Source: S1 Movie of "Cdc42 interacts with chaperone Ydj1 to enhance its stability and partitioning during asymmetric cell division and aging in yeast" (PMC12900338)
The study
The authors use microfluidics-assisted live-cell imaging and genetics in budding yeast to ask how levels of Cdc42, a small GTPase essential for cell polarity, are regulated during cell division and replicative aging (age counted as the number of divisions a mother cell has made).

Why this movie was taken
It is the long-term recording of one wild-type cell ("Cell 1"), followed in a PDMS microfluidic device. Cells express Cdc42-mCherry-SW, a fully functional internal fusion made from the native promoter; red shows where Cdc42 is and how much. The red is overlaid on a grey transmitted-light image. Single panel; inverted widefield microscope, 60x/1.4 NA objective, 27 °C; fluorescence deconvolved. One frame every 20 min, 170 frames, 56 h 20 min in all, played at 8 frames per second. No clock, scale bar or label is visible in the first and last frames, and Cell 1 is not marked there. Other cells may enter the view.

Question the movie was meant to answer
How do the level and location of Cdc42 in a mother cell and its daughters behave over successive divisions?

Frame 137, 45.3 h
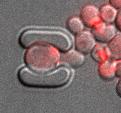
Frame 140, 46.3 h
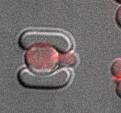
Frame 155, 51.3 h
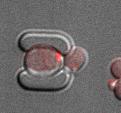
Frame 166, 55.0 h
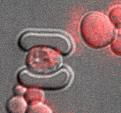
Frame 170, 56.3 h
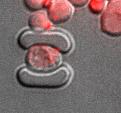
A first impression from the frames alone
Mother-daughter Cdc42 contrast disappears late in life. At 48.0-49.7 h and again at 51.3 h the daughters are as bright as their mother or slightly brighter, after many divisions with dimmer daughters. Loss of retention with age would mean that daughters of very old mothers inherit more Cdc42, which could contribute to loss of daughter rejuvenation. These daughters are large, and the mother's own signal is falling as a pale compartment occupies her body, so the ratio could change without any change in partitioning.

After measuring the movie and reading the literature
Two late bright daughters, then contrast returns
In one very old yeast mother, two consecutive late daughters became about as bright in Cdc42 as she was, but her last two daughters were dimmer again, and some of her young daughters had been just as bright.

What could not be tested comes first: there is no cytokinesis marker, no second mother with the same imaging, and the late daughters wash away. Everything below concerns one cell.

The reader proposed that this old mother stops keeping Cdc42 to herself. I measured mother and daughter on 55 large-bud frames of 39 divisions. Of the 8 measured frames from 145 on, 2 reach parity: 146 (1.08) and 150 (1.17). Frames 145 and 149 are raised (0.75, 0.82). Then contrast returns: 0.51 at 154, 0.77 at 155, 0.69 and 0.65 at the last division. So it weakens over divisions 36 and 37 and recovers; it does not disappear. Six of the first 35 divisions also reach 0.8, and there is no trend with age (rho -0.13, p = 0.43).

Why were these two daughters bright? Both parity frames show a bright patch in the daughter and one in the mother, and 5 of 6 frames at or above 1 are patched, 3 of them from young divisions. I infer that the daughters had begun to repolarise after division, a stage the authors do not measure. This is not the whole answer. Twelve of 17 patched frames stay below 1, and removing the brightest 30% of both cells leaves 1.07 and 1.00, ranks 2 and 3 of 55. Daughter signal in divisions 36-37 is the highest of all 39. I therefore lowered this explanation to about 60% and give a real transient excess about 30%. Neck bleed helps too: away from the neck the daughter is below parity (0.93, 0.81).

The reader's own cautions fare differently. These daughters are not unusually large, only those at 155 and 159 are. The mother's signal is near her peak in 145-150, so a vacuole does not create the rise; masking her lowers the ratios to 0.76 and 0.77 but leaves their ranks. One result favours the reader: a rough content share is about twice its value just before in the last four divisions, though below that in youth.

The paper already tests the general claim. Daughters of old mothers remain dimmer (Fig 3A, 37 pairs), and 7 of 37 lineages were symmetric at the final division (Fig 3B). Fig 1A skips frames 145-150 of this cell, and Fig 4B shows near-equal pairs occur in wild type. A review notes that aged cells sometimes divide symmetrically.

What is left as new is a possible reversible lapse in 2 divisions of 1 cell, cause unknown. Imaging every few minutes with a septin marker, in many mothers, would decide it.

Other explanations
1. A real, transient excess of Cdc42 in the daughters of divisions 36-37 (about 30%). For: highest daughter signal of 39 divisions; survives patch removal. Against: single cell, 2 divisions; young frame 14 is higher (1.21 after the same removal), 38 and 95 similar (0.96, 0.99); blur from the patches is not excluded; gone by 154.
2. Progressive age-linked loss of retention, the reader's reading (about 4%). For: last four vs rest p = 0.027, post hoc. Against: no age trend, last 10 vs rest p = 0.81, the last two divisions at 0.64-0.67, and Fig 3A.
3. Mother dilution by a pale vacuole. Does not explain 145-150: mother mean 49 and 45 against a maximum of 54. With mother restricted to her upper half of pixels and the daughter patch removed, the ratio drops to 0.76 and 0.77 at 146 and 150 (no longer parity), but so do all frames (earlier mean 0.43) and they still rank 4 and 2 of 55. May contribute at 154-155, where her mean is 35.
4. Unusually large daughters. Not at 145-150 (drawn radius 9-9.5 px, others 6.5-10); yes at 155 and 159 (11-12 px).
5. Neck bleed from blur and colour blocks. Contributes: daughter pixels well away from the neck give 0.60, 0.93, 0.75, 0.81 at 145, 146, 149, 150, below parity, but 146 and 150 still rank 4 and 5 of 55.

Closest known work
Nearest: PMC12900338 (source, opened): same cell and strain; symmetric Cdc42 in 7 of 37 lineages at the final division, asymmetry in old pairs overall. What is left: near-parity at the fourth- and third-last divisions that then reverses, in 1 cell.
PMC7328677 (opened passages): says aged cells sometimes divide symmetrically and daughters of very old mothers often have reduced life span. Differs: no Cdc42 levels per division.
PMC7598927 (opened passages): model in which daughters of old mothers are disadvantaged; cites Kennedy 1994 (not opened). Differs: damage, not Cdc42.
PMC4175738 (opened, keyword passages only): mother-daughter pH asymmetry; a different protein.
PMC3582507 (not opened, abstract in search only): cytokinesis and Cdc42 repolarisation beside the division site.

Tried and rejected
My first explanation, that the daughter patch alone makes the parity, failed its own test: trimming the brightest 30% leaves 1.07 and 1.00. Vacuole masking, medians, patch-free frames, neck-free daughter pixels and jitter all leave divisions 36-37 high in rank but inside the earlier range. A rough spheroid content ratio (daughter/mother) is 0.19-0.24 in the last four divisions, against about 0.10 just before and 0.33 in divisions 1-10; over life it falls (rho -0.54), so very late daughters may receive a larger share than mid-life ones, partly because they are bigger; this counts towards the reader. My ratios are background-subtracted and not comparable in size with the paper's. Daughters wash away, so fate is untested.

